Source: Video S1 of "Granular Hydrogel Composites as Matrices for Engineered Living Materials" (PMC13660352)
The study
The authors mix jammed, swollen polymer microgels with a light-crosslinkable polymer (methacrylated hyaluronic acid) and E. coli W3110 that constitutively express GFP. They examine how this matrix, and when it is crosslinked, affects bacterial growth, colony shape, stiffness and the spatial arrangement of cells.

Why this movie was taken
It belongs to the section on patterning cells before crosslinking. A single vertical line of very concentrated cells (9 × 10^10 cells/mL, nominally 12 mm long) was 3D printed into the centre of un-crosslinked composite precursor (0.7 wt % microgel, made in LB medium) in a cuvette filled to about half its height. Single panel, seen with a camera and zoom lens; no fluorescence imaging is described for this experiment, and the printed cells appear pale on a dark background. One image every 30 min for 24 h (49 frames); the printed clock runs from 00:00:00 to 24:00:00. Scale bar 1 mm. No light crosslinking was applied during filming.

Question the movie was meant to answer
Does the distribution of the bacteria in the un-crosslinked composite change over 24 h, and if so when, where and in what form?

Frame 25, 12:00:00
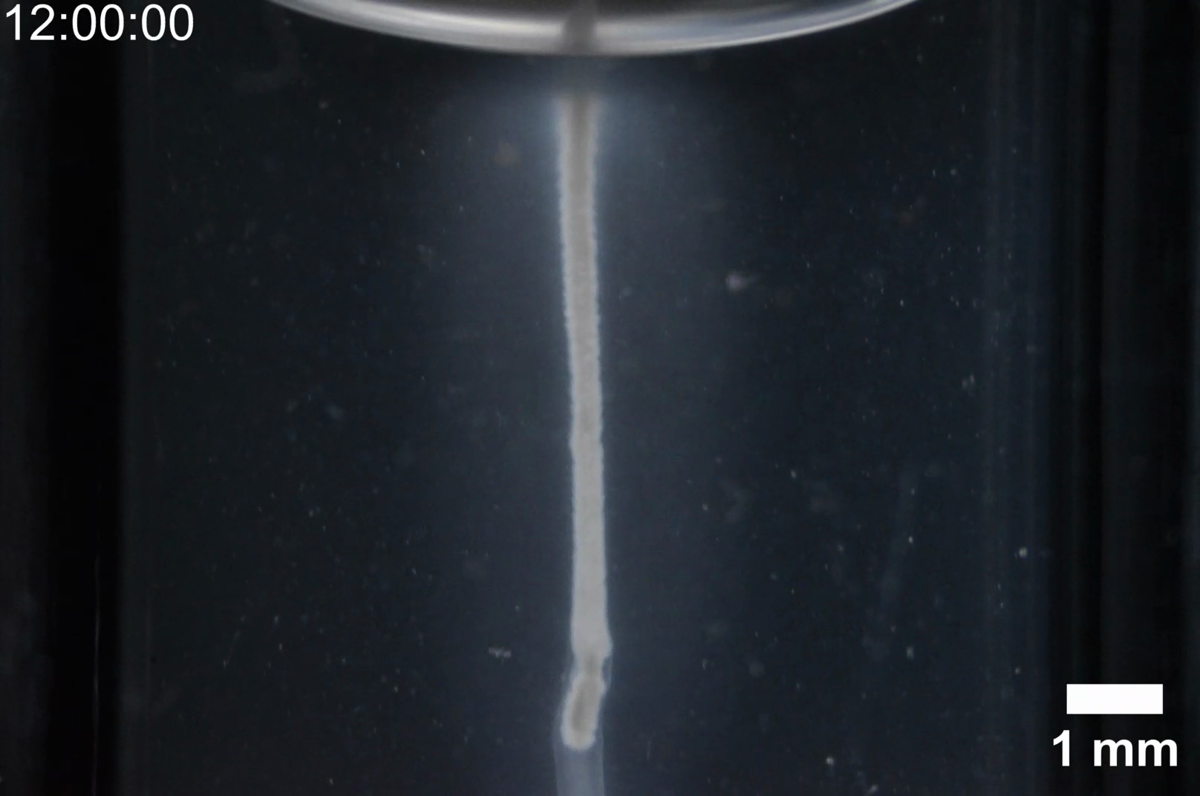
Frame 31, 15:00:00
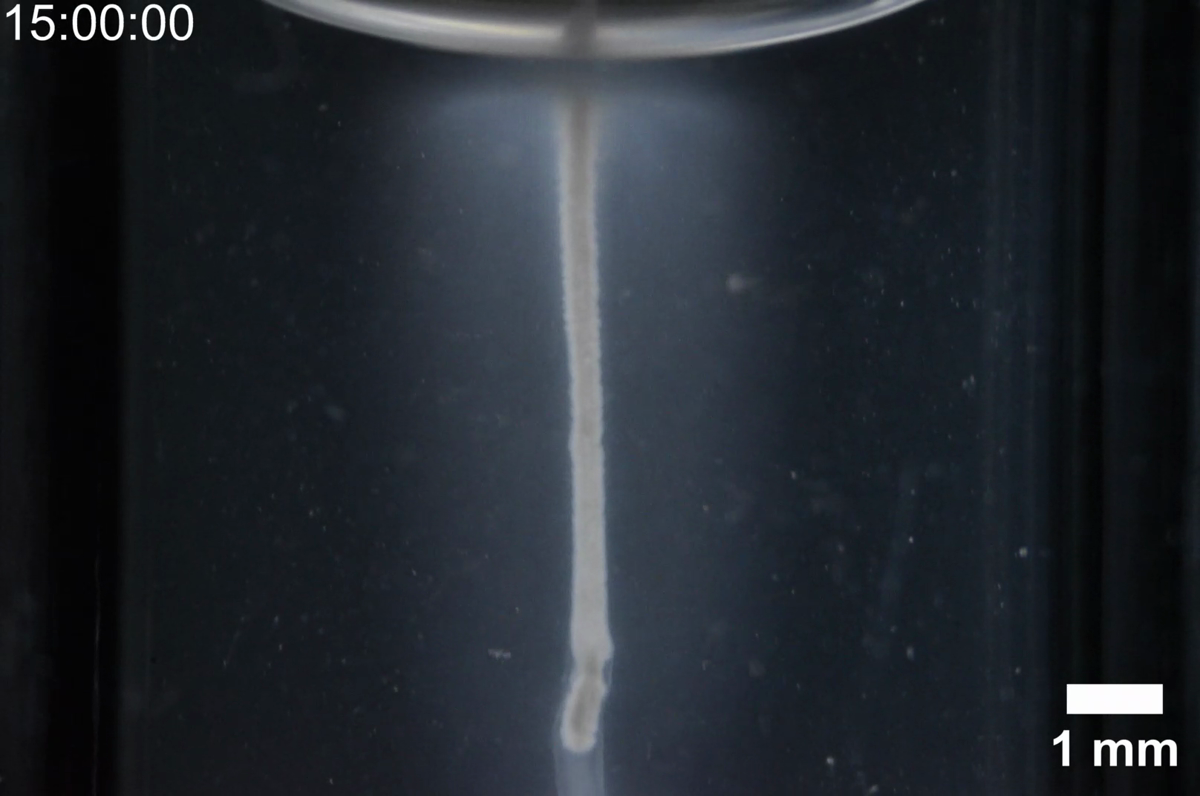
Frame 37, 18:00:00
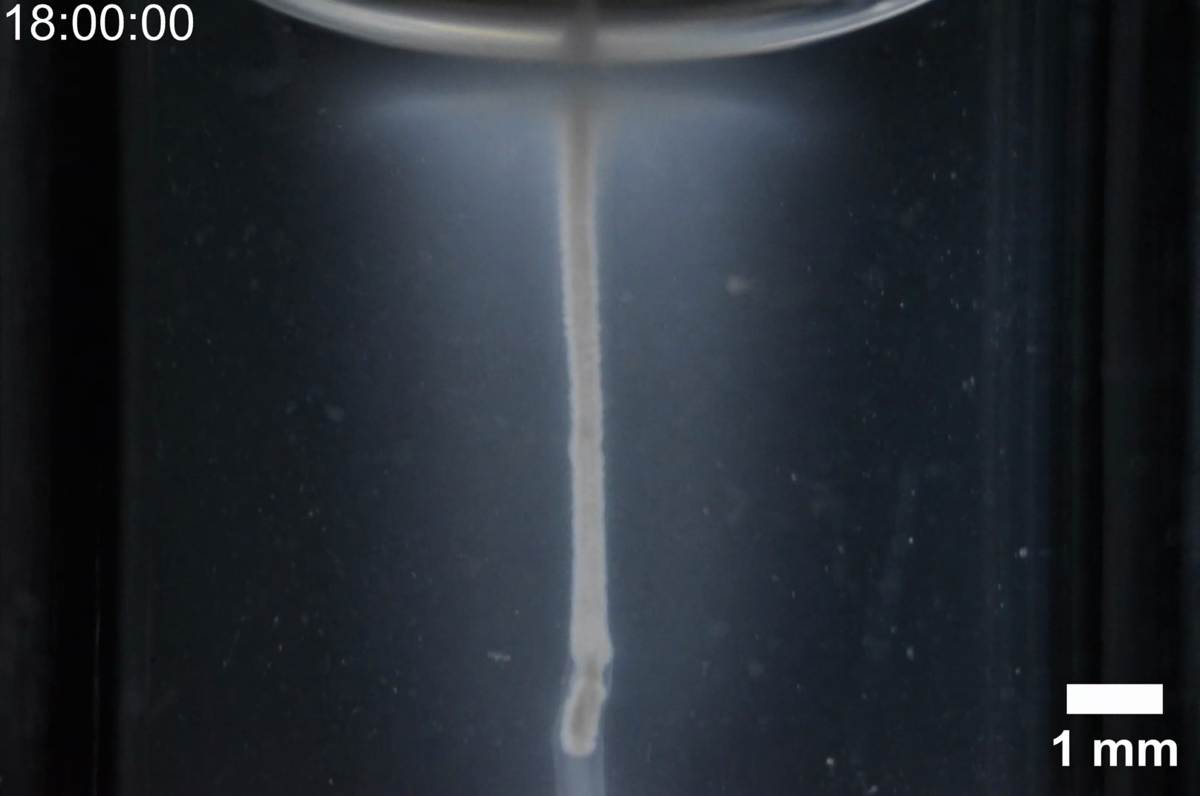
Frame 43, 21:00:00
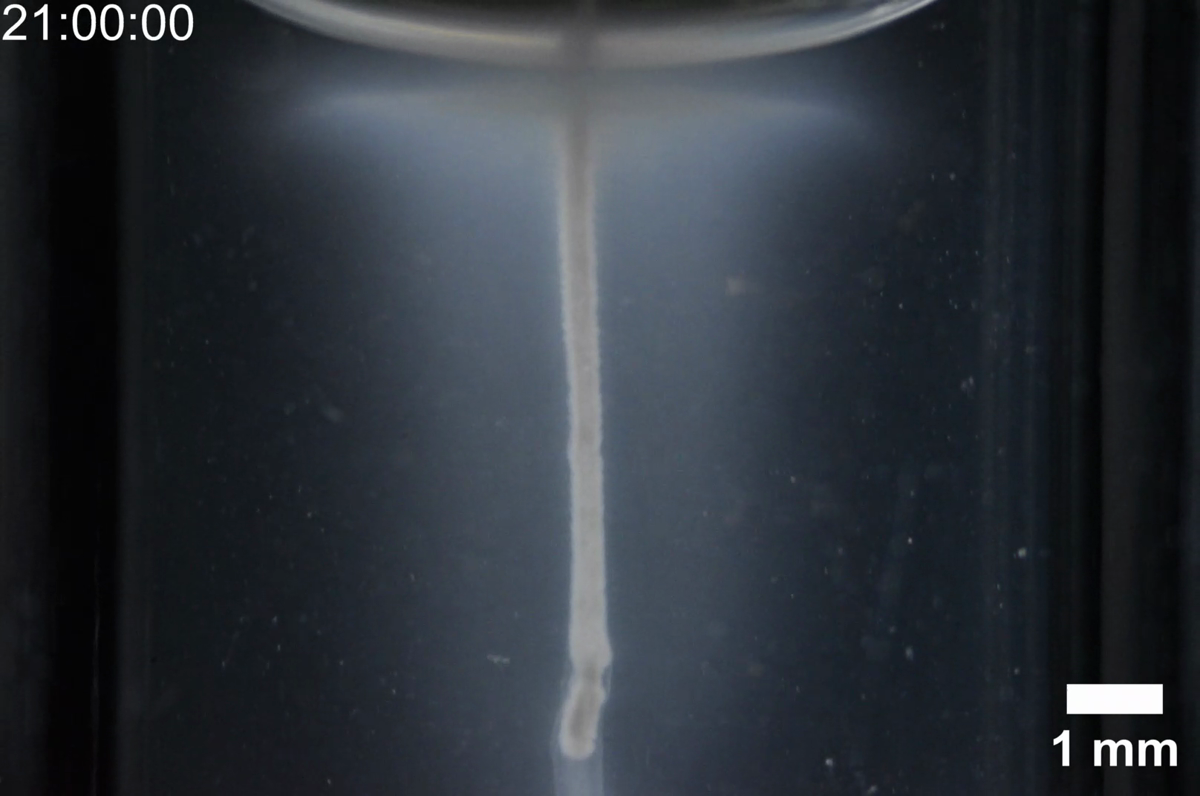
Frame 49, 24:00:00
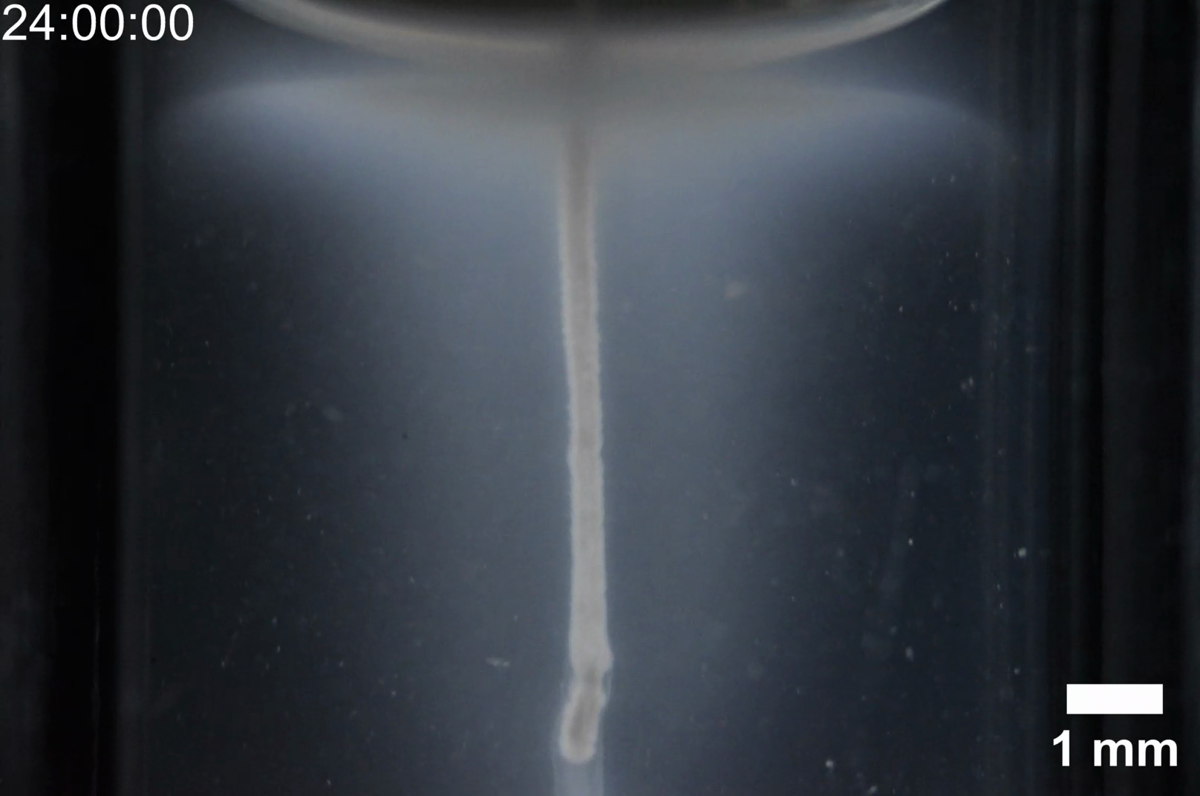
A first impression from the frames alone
The cap arches the opposite way to the air surface, with its leading tips deepest below the air. Seen: from about 13:30 the cap's crisp upper edge is flat to slightly convex upward. By 22:30-24:00 its outer tips bend downward, while the meniscus rises toward the cuvette walls. The gap to the air therefore grows from roughly 0.4 mm near the cord to probably more than 1 mm at the tips. Inference: an edge drawn by meniscus shading should roughly follow the meniscus, so the opposite curvature favours a real cell layer. A layer tracking a preferred oxygen level would do this: respiring cells near the cord keep oxygen shallow, while at the sparse leading edge oxygen reaches deeper and the layer dips. The notes give the gap at one position only and do not use the edge's shape. Refraction through the curved surface and projection of a three-dimensional disc remain alternatives.

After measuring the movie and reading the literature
Bacterial cap does not follow the air surface
In one film, bacteria spreading from a printed line form a bright cap whose upper edge stays nearly level or arches gently down at its tips while the air surface above curves up, leaving the tips about a millimetre below the air; a slightly tilted view explains this as well as an oxygen-following layer does.

The tests that would settle the cause could not be run. There is one movie, no flat-surface comparison, no oxygen measurement, no second viewing angle and no mutant. What follows concerns shape.

As bacteria spread from the printed cord, a bright cap forms a fraction of a millimetre below the air. The first reader saw its upper edge curve opposite to the sagging air surface. Fitting both sides together, this holds in 16 of 16 frames from 16:30 to 24:00. On the outer arms the edge falls outward in 8 of 8 late side-frames. It is weaker than it looks: one side at a time, the slope is clearly above zero in 12 of 16 frames on the right but 3 of 16 on the left, and the arch is not established before frame 34.

Two parts of the description change. The tips do not bend down with time; they keep one level to within about 6 pixels between 18 and 24 h, while the middle appears to rise. And most of the widening gap, from about 0.2 mm to 0.54 mm along the left arm at 24 h, comes from the meniscus climbing; the edge itself falls only 6 pixels there. The 1.3 mm tip gap relies on an extrapolated meniscus.

That a real scattering layer exists is well supported: a meniscus-shaped edge fits very badly, and the early gel haze shows no edge there, though that haze is faint. The layer also starts about where the solid cord begins, so its depth may be inherited from the print.

The oxygen explanation is possible but untested. A level disc seen about 4.5 degrees off edge-on in the gel predicts left-out frames with 3.2 pixels error, a layer lagging behind the front with 3.3, and a fixed arch with 5.0. The first two cannot be told apart, and the lag could come from age-dependent thickening as well as from oxygen. Haze above the cap reaches the air surface, so the gap is not shown to be free of cells.

The source paper describes the halo and front as nutrient chemotaxis and, in the passages read, says nothing of this shape. Figure 6 could not be opened; the supplement does not cover the experiment. E. coli stopping short of an oxygenated gel surface is known (PMC4726332). What remains new is the shape alone, in one sample.

Verdict: a real layer that ignores the meniscus; gentle arch, cause unresolved. A measured camera tilt is the first check.

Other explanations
1) True dip set by an oxygen level (first reader), about 20%. For: gap wider toward the sparse edge; lag-behind-front model fits (median error 3.0 px); band location depends strongly on cell density in a model of another species. Against: constant tip level does not demand it; most of the gap comes from the meniscus; lag model fails in f46-49 (errors 4-8 px); haze continues to the surface. No oxygen evidence.
2) True dip without oxygen sensing, older regions having grown or swum higher, about 27%. For: centre rises, tips stay level, level matches the cord top. Makes the same lag prediction as 1.
3) Tilted or perspective view of a level disc, about 43%. For: lowest held-out error, constant tips, nearly level colour ridge on the arms. Against: needs about 6 degrees in air (Snell's law), not stated in the paper and not measurable here; late-only fit gives 0.096 rather than 0.078; advantage over the lag model is small and not consistent frame by frame.
4) Meniscus shading or refraction drawing the edge, about 5%. Against: opposite curvature, no edge in the early haze. Not excluded: the haze is faint and no uniformly turbid gel was filmed.
5) Brightness saturation and projection distorting the edge near the axis: seen (f49 is brighter below than at the top near the cord; trace fails there), and it weakens all centre values. It is less likely to make the outer arms.

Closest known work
Nearest biology: PMC4726332 (opened at passages). Same: E. coli in hydrogel under a vertical oxygen gradient, most chemotactic strains accumulating within the gel and not at the oxygenated surface (MG1655 at the surface). Different: thin gel, no lateral spreading or edge shape in what I read.
Nearest system: PMC8903832 (opened at passages). Same: E. coli cylinders printed in jammed microgels, outward fronts, oxygen-limited interior. Different: oxygen-permeable oil on top; passages read report no layer under the air surface.
PMC6525433 (opened at passages): Azospirillum aerotactic band away from a meniscus, location dependent on cell density. Different species, capillary, one dimension, minutes.
PMC13660352 (opened): the source; front reported, cap shape not mentioned in passages read.
Left as new: only the shape, a sideways-spreading sub-surface layer whose edge does not follow the meniscus, in one sample.

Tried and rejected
Edge by steepest gradient and first peak: unreliable near the cord. Robust per-side slopes: weak on the left, absent before f34. Cord visibility as cap depth: the masked depth grows with time but the surrounding halo confounds it. Meniscus reflection as a tilt gauge: a grey cord-like image above the meniscus widens as the cord does, but the curved surface prevents an angle estimate. Fixed-position edge over time: noisy before f43. Literature: nine of ten searches used, none returned an arched sub-surface layer.

